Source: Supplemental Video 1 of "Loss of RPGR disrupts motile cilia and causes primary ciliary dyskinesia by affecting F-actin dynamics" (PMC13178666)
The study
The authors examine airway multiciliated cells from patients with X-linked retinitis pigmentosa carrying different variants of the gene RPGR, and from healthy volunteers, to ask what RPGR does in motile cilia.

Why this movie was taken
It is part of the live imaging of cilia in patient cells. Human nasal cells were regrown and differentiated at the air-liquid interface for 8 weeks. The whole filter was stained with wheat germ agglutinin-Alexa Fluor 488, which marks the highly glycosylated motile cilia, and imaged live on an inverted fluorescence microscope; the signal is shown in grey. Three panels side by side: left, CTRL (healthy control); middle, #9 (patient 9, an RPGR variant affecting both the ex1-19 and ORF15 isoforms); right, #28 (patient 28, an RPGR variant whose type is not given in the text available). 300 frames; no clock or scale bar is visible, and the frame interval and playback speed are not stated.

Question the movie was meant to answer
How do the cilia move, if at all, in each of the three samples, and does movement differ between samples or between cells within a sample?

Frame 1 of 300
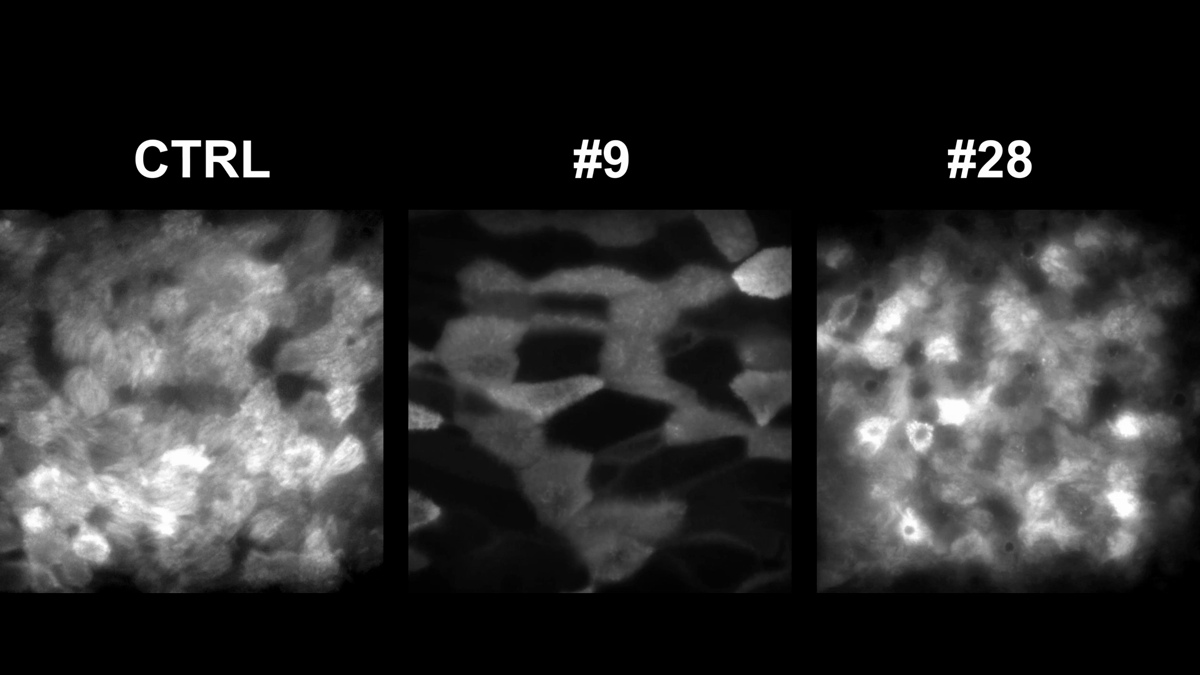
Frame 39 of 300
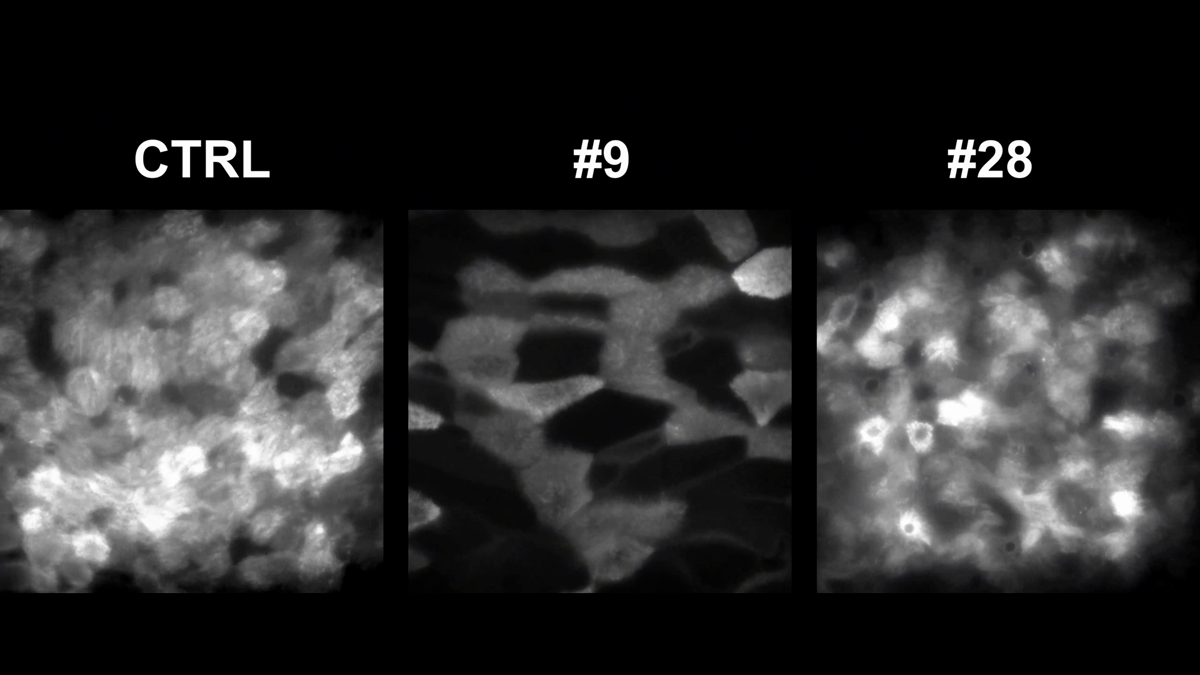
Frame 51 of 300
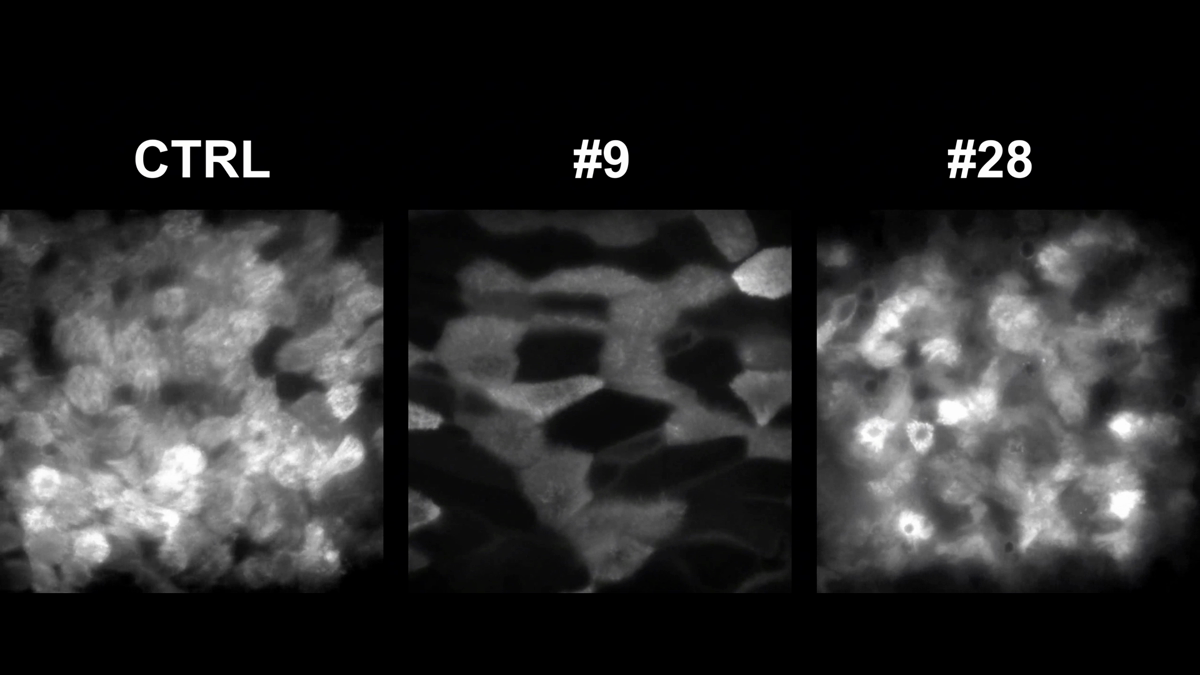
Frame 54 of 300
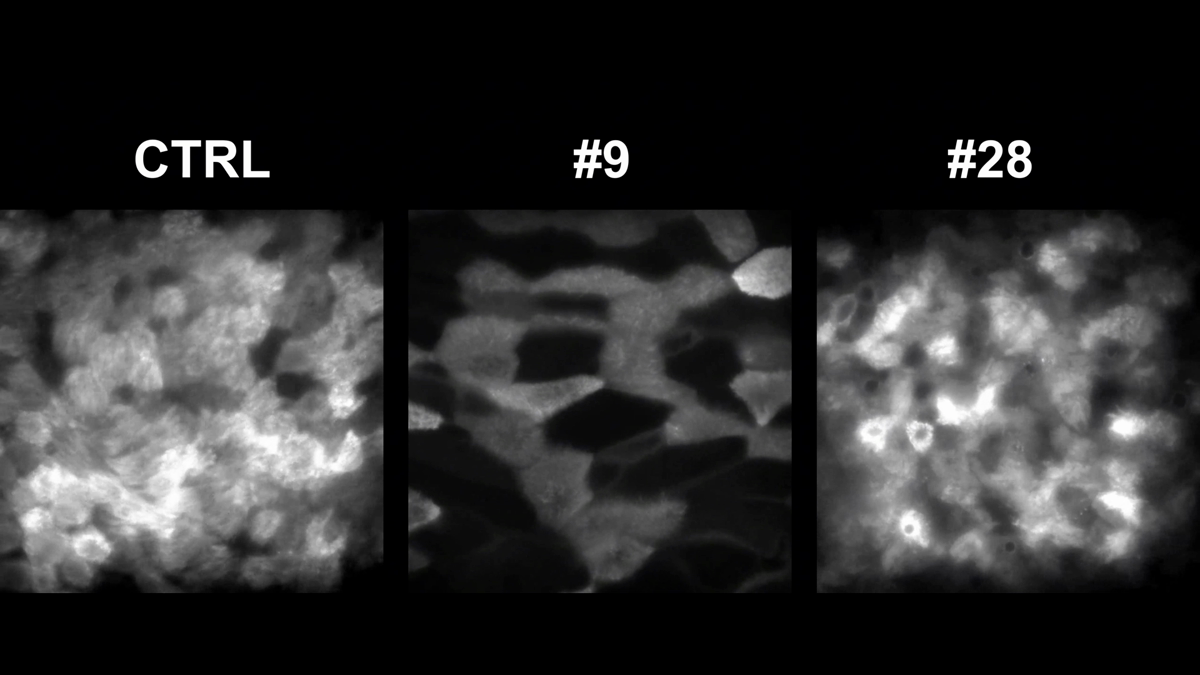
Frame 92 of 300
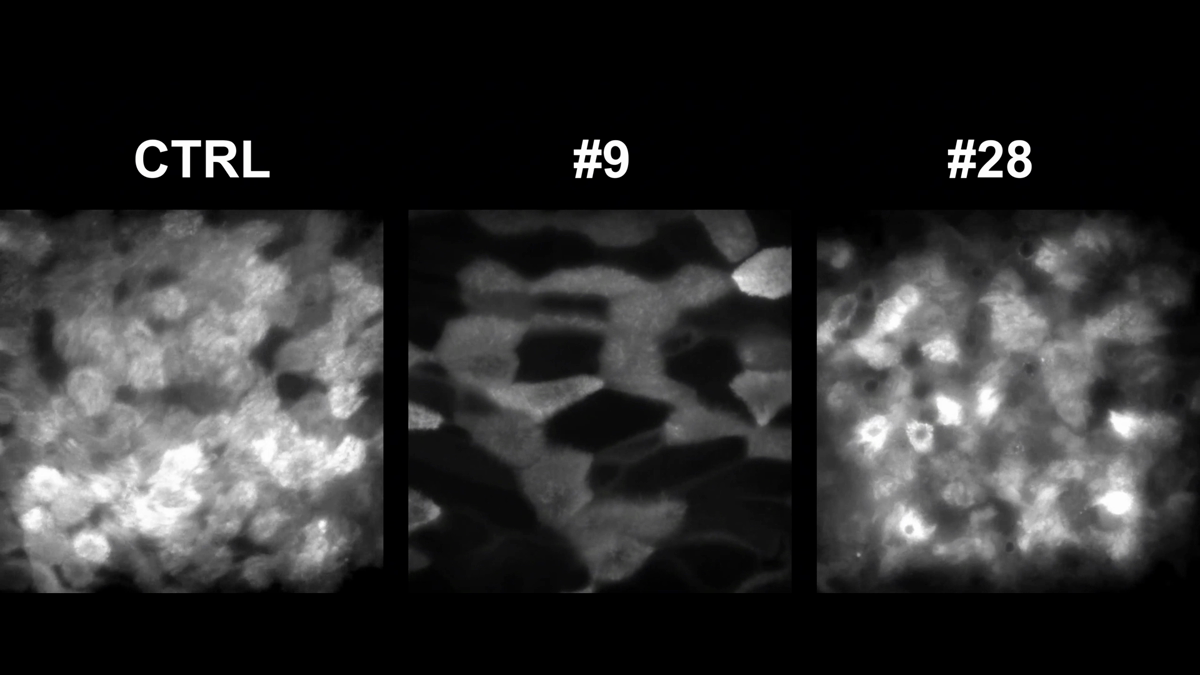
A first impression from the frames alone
Patient 9's epithelium differs in architecture as well as motility. Seen: patient 9's cells are large, flat-looking and sharply polygonal, with an all-or-little mosaic of wheat germ agglutinin label. Several unlabelled cells are stretched along a common axis. The control and patient 28 show small, rounded, tufted apices. Nothing moves in any frame. Inference: if magnification matches, this field may be squamous-like or incompletely differentiated, perhaps from culture failure, donor inflammation or a true effect of the variant. The stillness would then partly reflect too few mature multiciliated cells rather than only failed axonemes. The fine fringes argue that some cells did ciliate.

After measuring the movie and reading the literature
One patient's airway cells look stretched and aligned
In the film, patient 9's still airway sheet is a mosaic of angular labelled cells and stretched, nearly unlabelled ones lying along one axis, and 3 of the 5 pictures of this patient's cells that could be read show clearly stretched cells, a change of cell shape the paper pictures but does not measure; its cause is untested.

What could not be tested comes first. There is one patient 9 movie field, no cell-type marker, no height information and no corrected line. Squamous change, culture failure and a variant effect therefore remain untested.

What is seen: label covers 46% of the patient 9 field in angular plates beside nearly unlabelled cells, against 74% in the control and patient 28. Edges share one axis: coherence 0.40, the highest of 13 panels; four knockout panels reach 0.03-0.24. One control reaches 0.32 from combed cilia, so alignment is not cell shape alone. Fluctuation is 0.015 against 0.064 and 0.055, although the authors' map of the field has scattered slow pixels.

What is not established is that the cells are larger. Six outlined cells look large, mostly 150-330 um2 by the figure's single scale bar. But texture length does not separate the panels, dark-patch area equals that of one control in Video 4, and dark-patch aspect ratio is no higher than in control or patient 28.

The mosaic is not special to patient 9: 4 of 4 knockout panels show it. Short or still cilia probably leave apices outlined, though a knockout that beats at normal frequency shows it too.

Stretching is better supported by other pictures. Of five readable case 9 pictures, three are clearly elongated: this field, Fig 8A and Supp Fig 10C. One is ambiguous and one compact. Fig 8A uses phalloidin, so cilia motion cannot explain it; its cells are narrow, which again argues against simple enlargement. That single untreated field has two ciliated cells, while single LatA and Y27632 fields have many. The movie does not show such scarcity.

The paper pictures this without measuring it. Its ciliation score is per multiciliated cell and so blind to how many cells became multiciliated; FOXJ1 and CCNO were checked in knockouts only. I found no text on cell shape, but Supp Figs 19 and 21 were not viewed.

So the first reader is right about architecture in this field, unproven on size, and unsupported on squamous identity. A shortage of ciliated cells cannot explain the stillness of labelled, fringed cells, since beat mode was scored per cell. Mechanism is inference: drug fields point towards actin, unaligned knockouts away. Elongated airway sheets are known from unjamming; what is new is only their occurrence in one RPGR patient's culture. The practical point is that counts of ciliated cells should accompany per-cell scores.

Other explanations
1. Different magnification: about 7%. One objective stated, compatible beat frequencies; one bar for three panels.
2. Visibility only: explains the mosaic; would not give stretched outlines in phalloidin. Alone about 20%.
3. Insert, passage, donor or inflammation: fits one unreplicated field and the compact field in Supp Fig 11C. Against: elongation in separate experiments at 4 and 8 weeks. As main cause about 50%.
4. RPGR-actin effect on cell shape or ciliated-cell yield: LatA and Y27632 fields from patient 9 show many ciliated, less uniformly stretched cells (one field each); long or large apices appear in some other patients, e.g. case 11 at 4 and 8 weeks. Against: 0 of 4 KO panels as aligned; FOXJ1/CCNO unchanged in KO, n=3; #28 not aligned; large apices also in some dark-labelled control comparisons are unmeasured. ROCK inhibition could help cultures regardless of genotype. About 25%.
5. Squamous metaplasia: about 10%, no marker.

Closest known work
Nearest opened outside the source: PMC10151827 (passages read): human bronchial ALI layers elongate apically in the unjamming transition, and basal cells elongate, enlarge and align stress fibres. Same: elongated airway sheet, actin. Differs: triggered by compression or radiation, bronchial, no RPGR or cilia defect. Source PMC13178666 (opened): pictures the same field and another elongated case 9 field, does not measure shape or MCC fraction. Left as new: only that such elongated, aligned regions occur in an RPGR patient's culture, seen in 3 of 5 pictures of one patient. Abstract only: PMC7026004 (radiation unjamming), PMC3934921 (ALI culture can alter PCD ciliary phenotype), PMC12663625 (RPGR-mutant RPE1 cells, ROCK inhibitor). Brody 2025, cited in the supplement, not found or opened: lead only.

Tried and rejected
Autocorrelation as cell size: came out against. Dark-patch area: inconclusive, one control equals #9; dark-patch aspect ratio: against. Alignment across 13 panels: supports #9 as most aligned. Mosaic unique to patient 9: rejected, 4 of 4 KO panels. Mosaic purely from stillness: weakened by beating KO HBEC 2. Few ciliated cells in the movie: not shown, 46% labelled. Frozen or duplicated frames: 8 near-zero steps in #9 fit compression of a still scene with slow drift. Bead movies and unlabelled files not opened.

